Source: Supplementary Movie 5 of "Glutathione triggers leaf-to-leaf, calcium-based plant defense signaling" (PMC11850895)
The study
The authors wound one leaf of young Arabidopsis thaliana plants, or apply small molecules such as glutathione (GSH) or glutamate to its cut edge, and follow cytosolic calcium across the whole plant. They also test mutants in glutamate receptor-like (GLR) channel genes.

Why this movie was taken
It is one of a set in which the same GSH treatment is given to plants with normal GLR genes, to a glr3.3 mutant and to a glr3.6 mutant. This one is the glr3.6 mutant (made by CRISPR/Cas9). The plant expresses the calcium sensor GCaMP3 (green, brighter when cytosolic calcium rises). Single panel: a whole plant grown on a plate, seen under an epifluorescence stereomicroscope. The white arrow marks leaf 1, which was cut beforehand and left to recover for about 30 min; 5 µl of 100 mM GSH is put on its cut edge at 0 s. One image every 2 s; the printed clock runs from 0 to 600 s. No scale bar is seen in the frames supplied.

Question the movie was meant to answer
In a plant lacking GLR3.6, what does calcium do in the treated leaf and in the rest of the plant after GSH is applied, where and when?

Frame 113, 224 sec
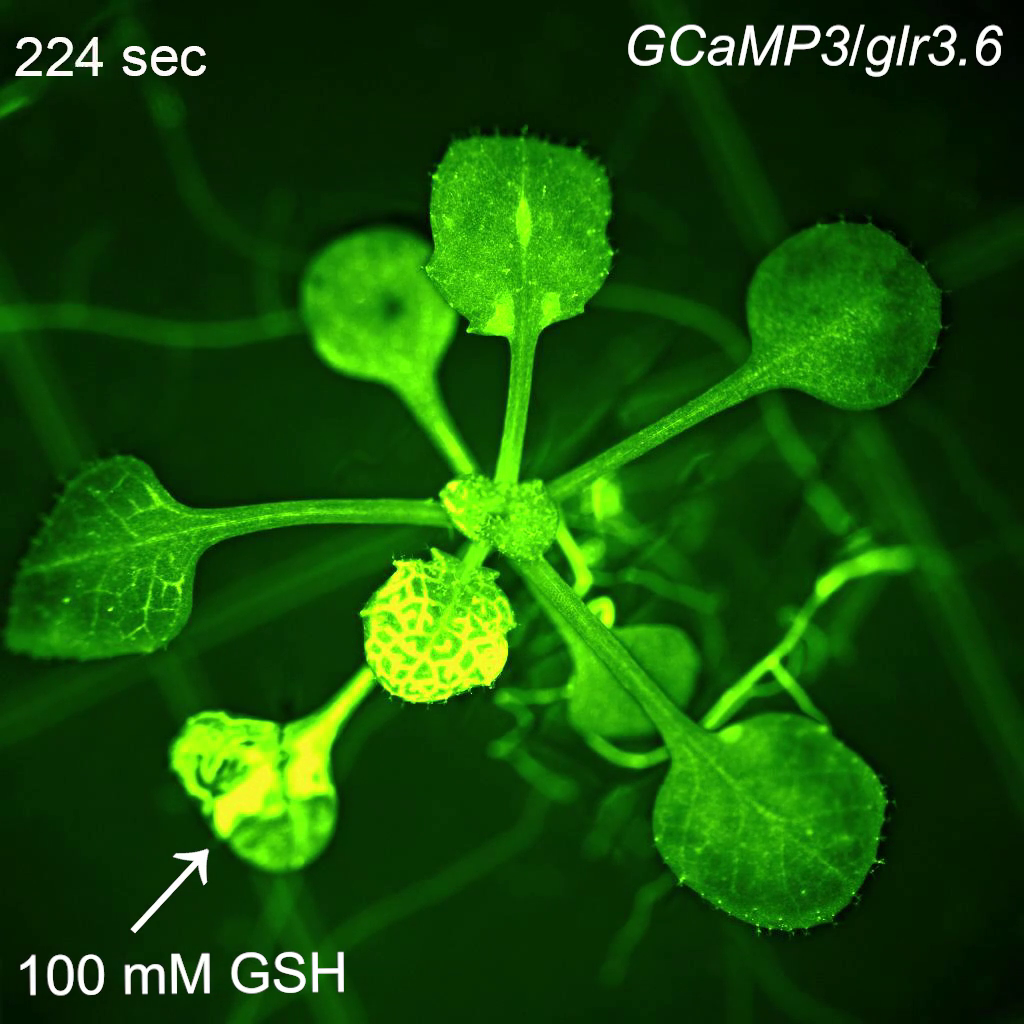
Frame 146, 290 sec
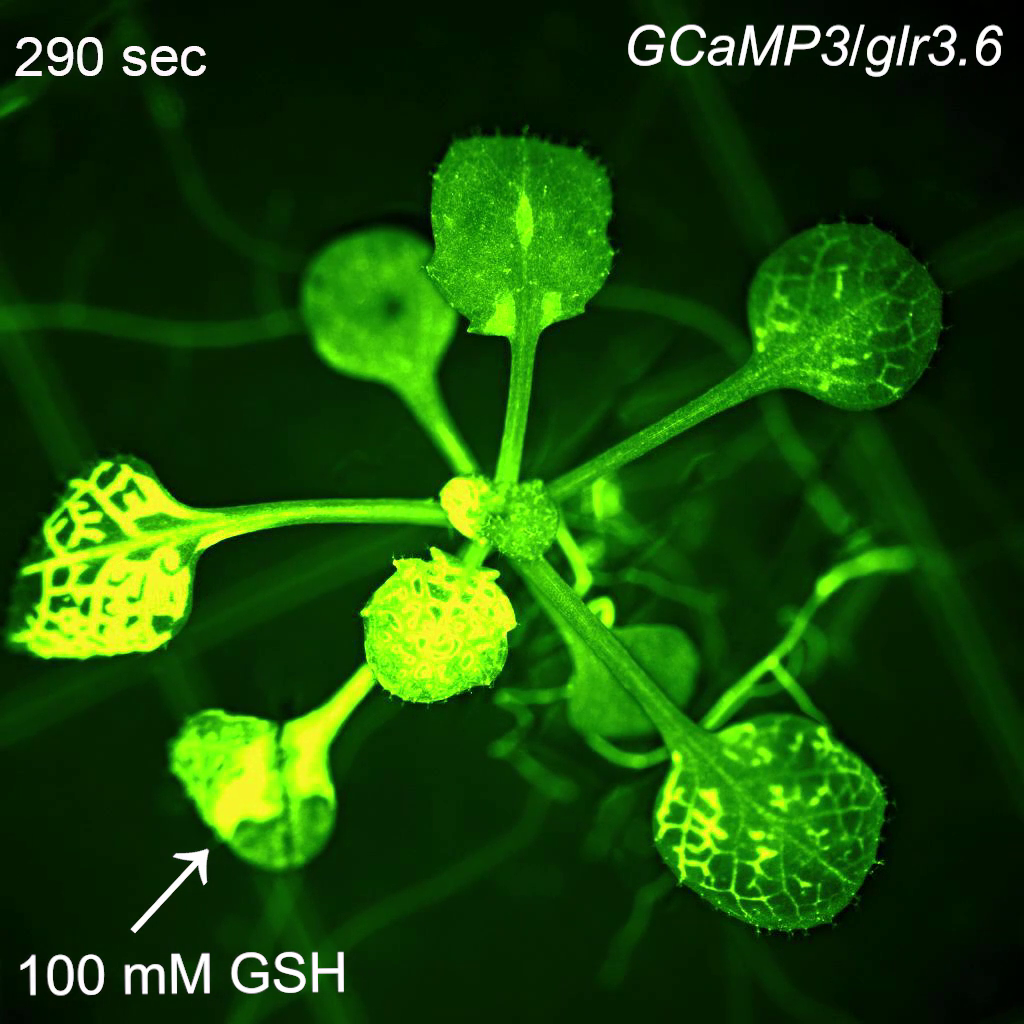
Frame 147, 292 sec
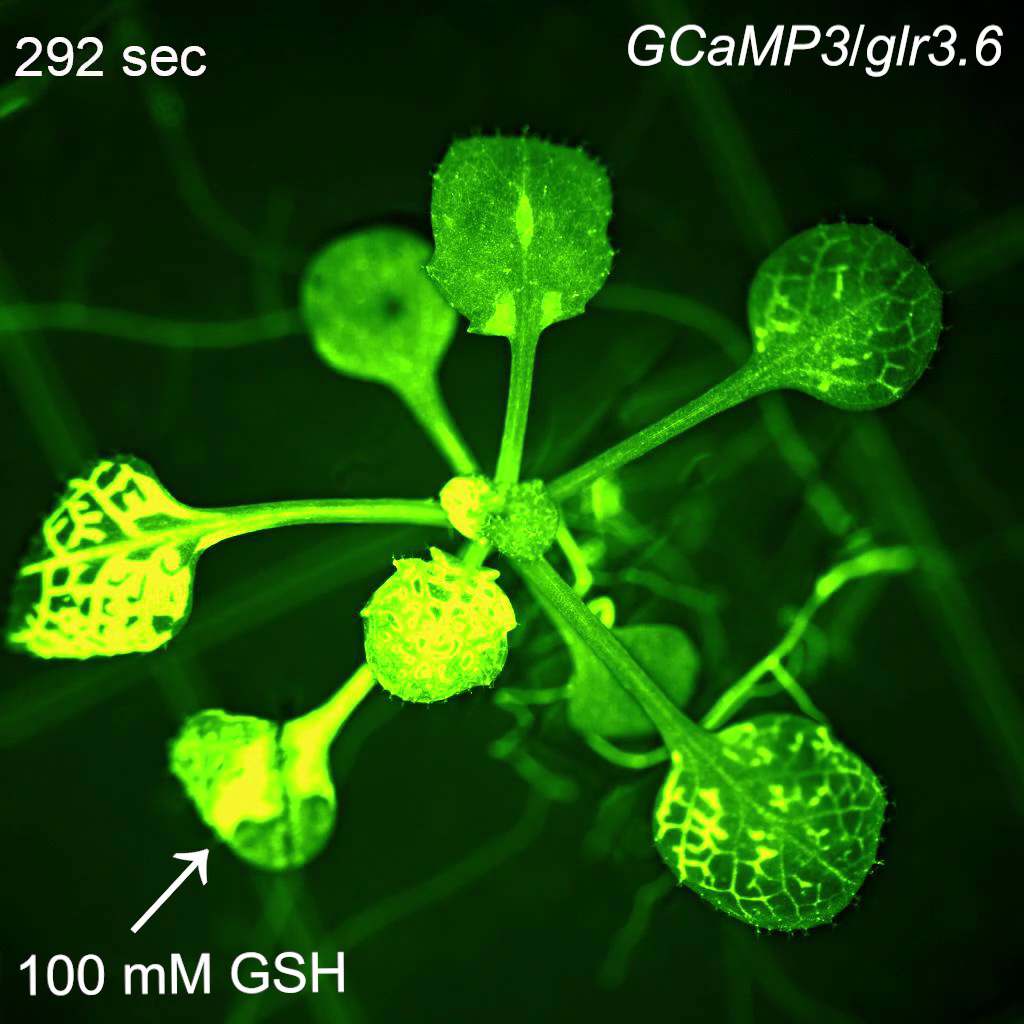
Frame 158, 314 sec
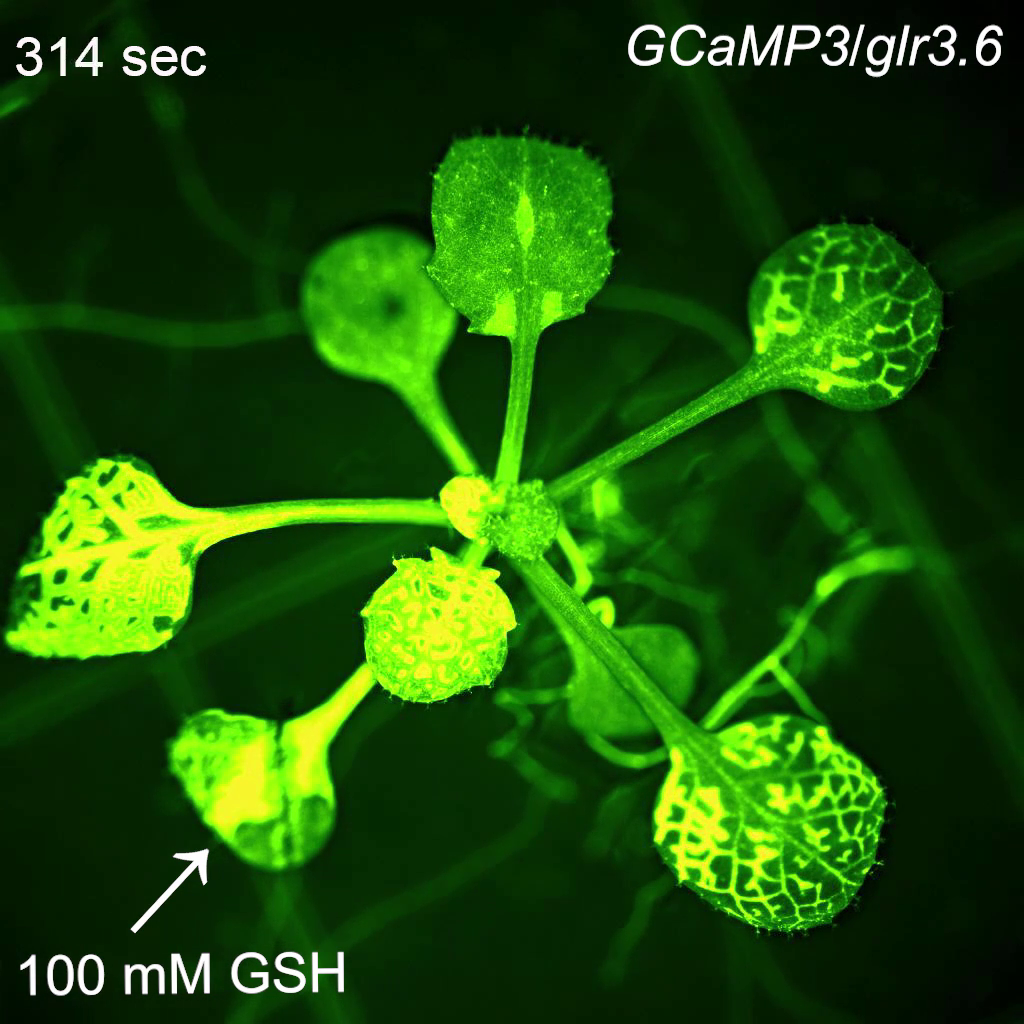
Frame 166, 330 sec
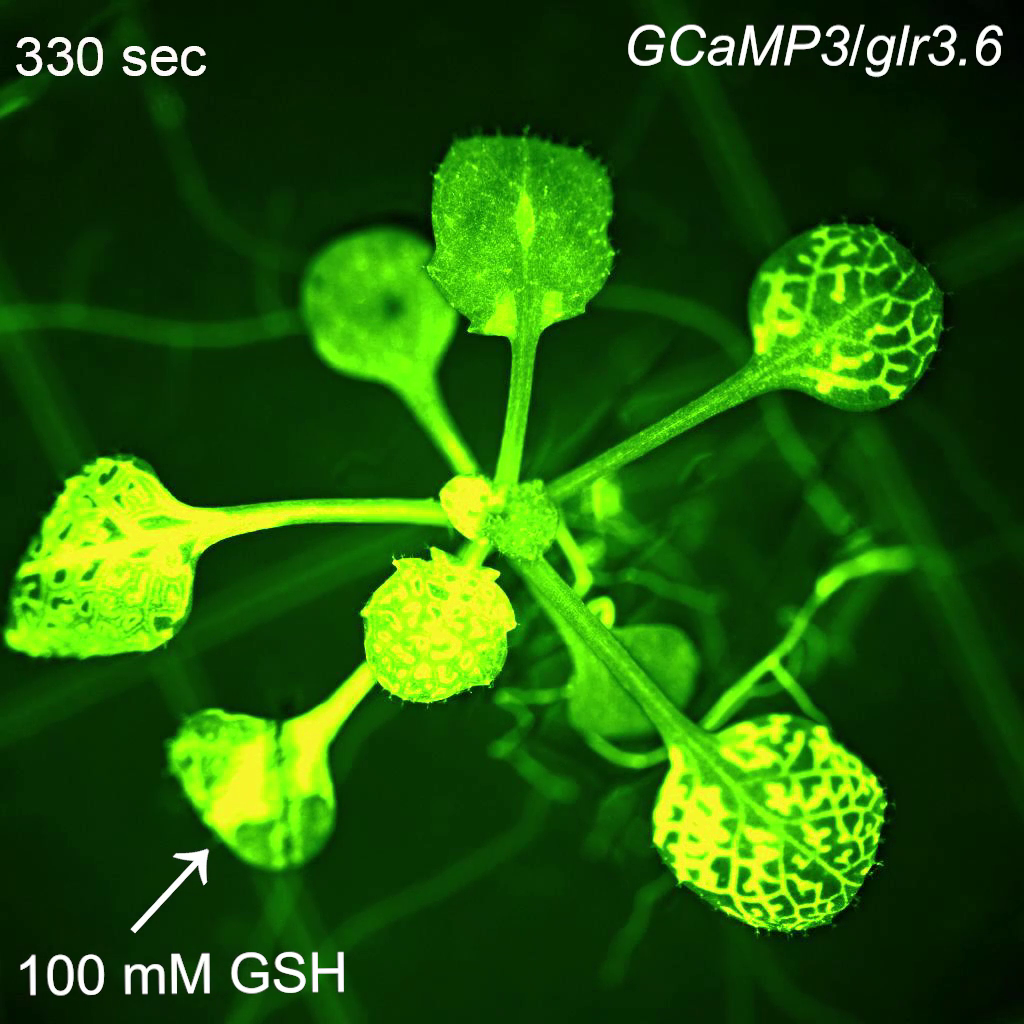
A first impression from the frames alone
Petiole calcium appears to rise after the blade, starting at its blade end. Seen: minor veins of this leaf are strongly lit by 224-240 s while its petiole stays near its resting look. By about 256-274 s a bright strip appears where the petiole meets the blade, and the rest of the petiole strengthens toward the crown over the following frames. Known: systemic calcium waves are usually described as travelling out along petiole and midrib before reaching the blade. Inference: the incoming cue may pass the petiole without a visible calcium rise, then a secondary calcium wave runs back from the responding blade toward the crown. That would make recruited leaves possible sources of further signal. A deep incoming rise, or stronger sensor visibility at the petiole base, could give a similar picture.

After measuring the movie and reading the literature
Side strand lights backwards into the leaf stalk
After glutathione is put on another leaf, one leaf's fine veins raise calcium before its stalk, and a side strand then lights backwards for a short way into the stalk, but a wave running along the whole stalk to the plant's centre is not shown.

No test here can show cause: nothing removes the blade, sees depth or isolates one vein. The whole-petiole return wave proposed by the first reader came out against in the leaf it was drawn from.

After glutathione is put on a cut leaf of a glr3.6 plant, the older left leaf's fine veins rise before its stalk (petiole). Minor veins reach +80 at 226-228 s, the petiole's central strand at 238-262 s. Display brightness jumps repeatedly, once by 21%, so only large rises are used.

From there the account splits. A strip on the lower petiole edge starts at the blade junction at 220-228 s and moves crownward at about 1.3-1.6 px/s for about 65 px, roughly the distal third. It starts earlier than the reader said. The central strand has no blade-to-crown gradient over 230 px (+0.003 s/px, -0.027 to +0.025; slightly crown-first at half-maximum). That meets the reader's refuting condition, 'all along its length at once'. A straight off-centre lane along the entire petiole does not recover the edge gradient, so the strip is a local, lane-sensitive feature.

In Movie 6, a normal-GLR leaf, a strand continuous with lit blade veins runs into the petiole from about 100 to 168 s, weakening as it goes. The clear count is 2 of 8 leaves examined. A consistent whole-petiole wave is seen in 0 of 8, with hints in three: the main upper-right leaf under one gain reference, Movie 3's upper leaf in a narrow lane (but crown-first in a wider one), and Movie 6's central path. Movie 3's right leaf runs crown-first in the petiole, and its small leaf's petiole precedes the blade. Order therefore varies between leaves, and neither blade-first nor a synchronous centre is a rule.

The source paper already states that GSH calcium begins in marginal veins and moves to mid veins, as a reviewer noted. Its figures plot leaf 6, not petiole timing. What is left as new is a short continuation of that inward order into the petiole, in a few leaves.

A vein-borne cue acting first in fine veins is plausible, since bulk flow in veins and glutathione acting through xylem are published, but it is inference. An onward signal from the leaf is not shown: the young crown tissue was bright by about 220 s, before this petiole's main rise.

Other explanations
(1) Secondary wave from blade through the whole petiole to the crown, making the leaf a source: about 12%. For: the local strip moves that way; the upper-right leaf's centre is blade-first with one gain reference (half-maximum +0.127 s/px, 0.098 to 0.151) but not the other (+0.038, -0.067 to 0.123); Movie 3 upper leaf's narrow central lane is blade-first (+0.10 to +0.20 s/px), with peak 303-281 kept along it; Movie 6 central path. Against: left-leaf centre is flat; lower-right centre flat or crown-first; Movie 3 upper leaf in a wider lane is crown-first (-0.053 to -0.084).
(2) Same cue everywhere, but petiole response slower or hidden (deep vein, bright resting signal): about 45% for the central lag. For: near-synchronous rise; epifluorescence. Against: does not give a moving strip.
(3) Delivery front: a chemical arriving at different times along the side strand, rather than calcium spreading: about 35% for the strip; not separable here.
(4) Gain, drift or scatter: about 10% for the strip. Petiole drift is 0.6 px or less between frames 111 and 161 and gain steps act everywhere at once, but the edge lane is narrow. Gain dominates the half-maximum times of the right-hand leaves, which cluster at the 350 s step.
(5) A glr3.6-specific effect: under 10%; Movie 6 has normal GLR genes.

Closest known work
Nearest: PMC11850895, the source (opened). Same: inward margin-to-midvein order after GSH. Left as new: a side strand carrying that order past the blade into the petiole in 2 of 8 leaves, and its difference from the centre in one leaf.
PMC9586480 (passages opened): vascular calcium waves and a tracer run in both basipetal and acropetal directions after cotyledon cuts, consistent with bulk flow; starts at the wound, not in a recruited leaf.
PMC12411437 (passages opened): calcium spreading outward from veins of systemic leaves after root wounding; no blade-to-petiole order in the passages read.
PMC10828190 (passages opened): glutathione introduced into the xylem triggers electrical signals; no petiole calcium timing found.
PMC12054841 (passages opened): cites near-simultaneous thickening along a neighbouring leaf after scorching; not calcium.
PMC10511701 (abstract only): leaf-tip touch gives calcium spreading towards the petiole; same direction, in the stimulated leaf.

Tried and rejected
Per-frame petiole outlining failed for x above about 350. Fixed +20/+40 rises on bright strands were rejected as within gain error; with +40 the two right-hand leaves look blade-first along the petiole (304 to 370 s; 300 to 432 s), but the amplitude falls crownward and the 350 and 398 s gain steps intervene, and half-maximum removes or weakens the gradient. Movie 3: the right leaf's petiole centre is crown-first (-0.55 to -0.82 s/px); bottom leaf rises at both ends with a gap between; the small leaf's crownward part precedes its blade (236-242 vs 332 s at +40), so blade-first order itself fails there. Movie 3 upper leaf: early blade veins reach +80 at 182 s and the petiole at 196-216 s, so blade-first holds by a small margin; one edge lane (232 to 296 s) resembles the strip, but its amplitude falls from 329 to 26 and it may slip off the petiole. glr3.3 onset map: weak rises along petioles and midribs, few fine veins. Glutamate map: petiole and veins rise at similar times. Two searches for back-propagation found no closer paper.

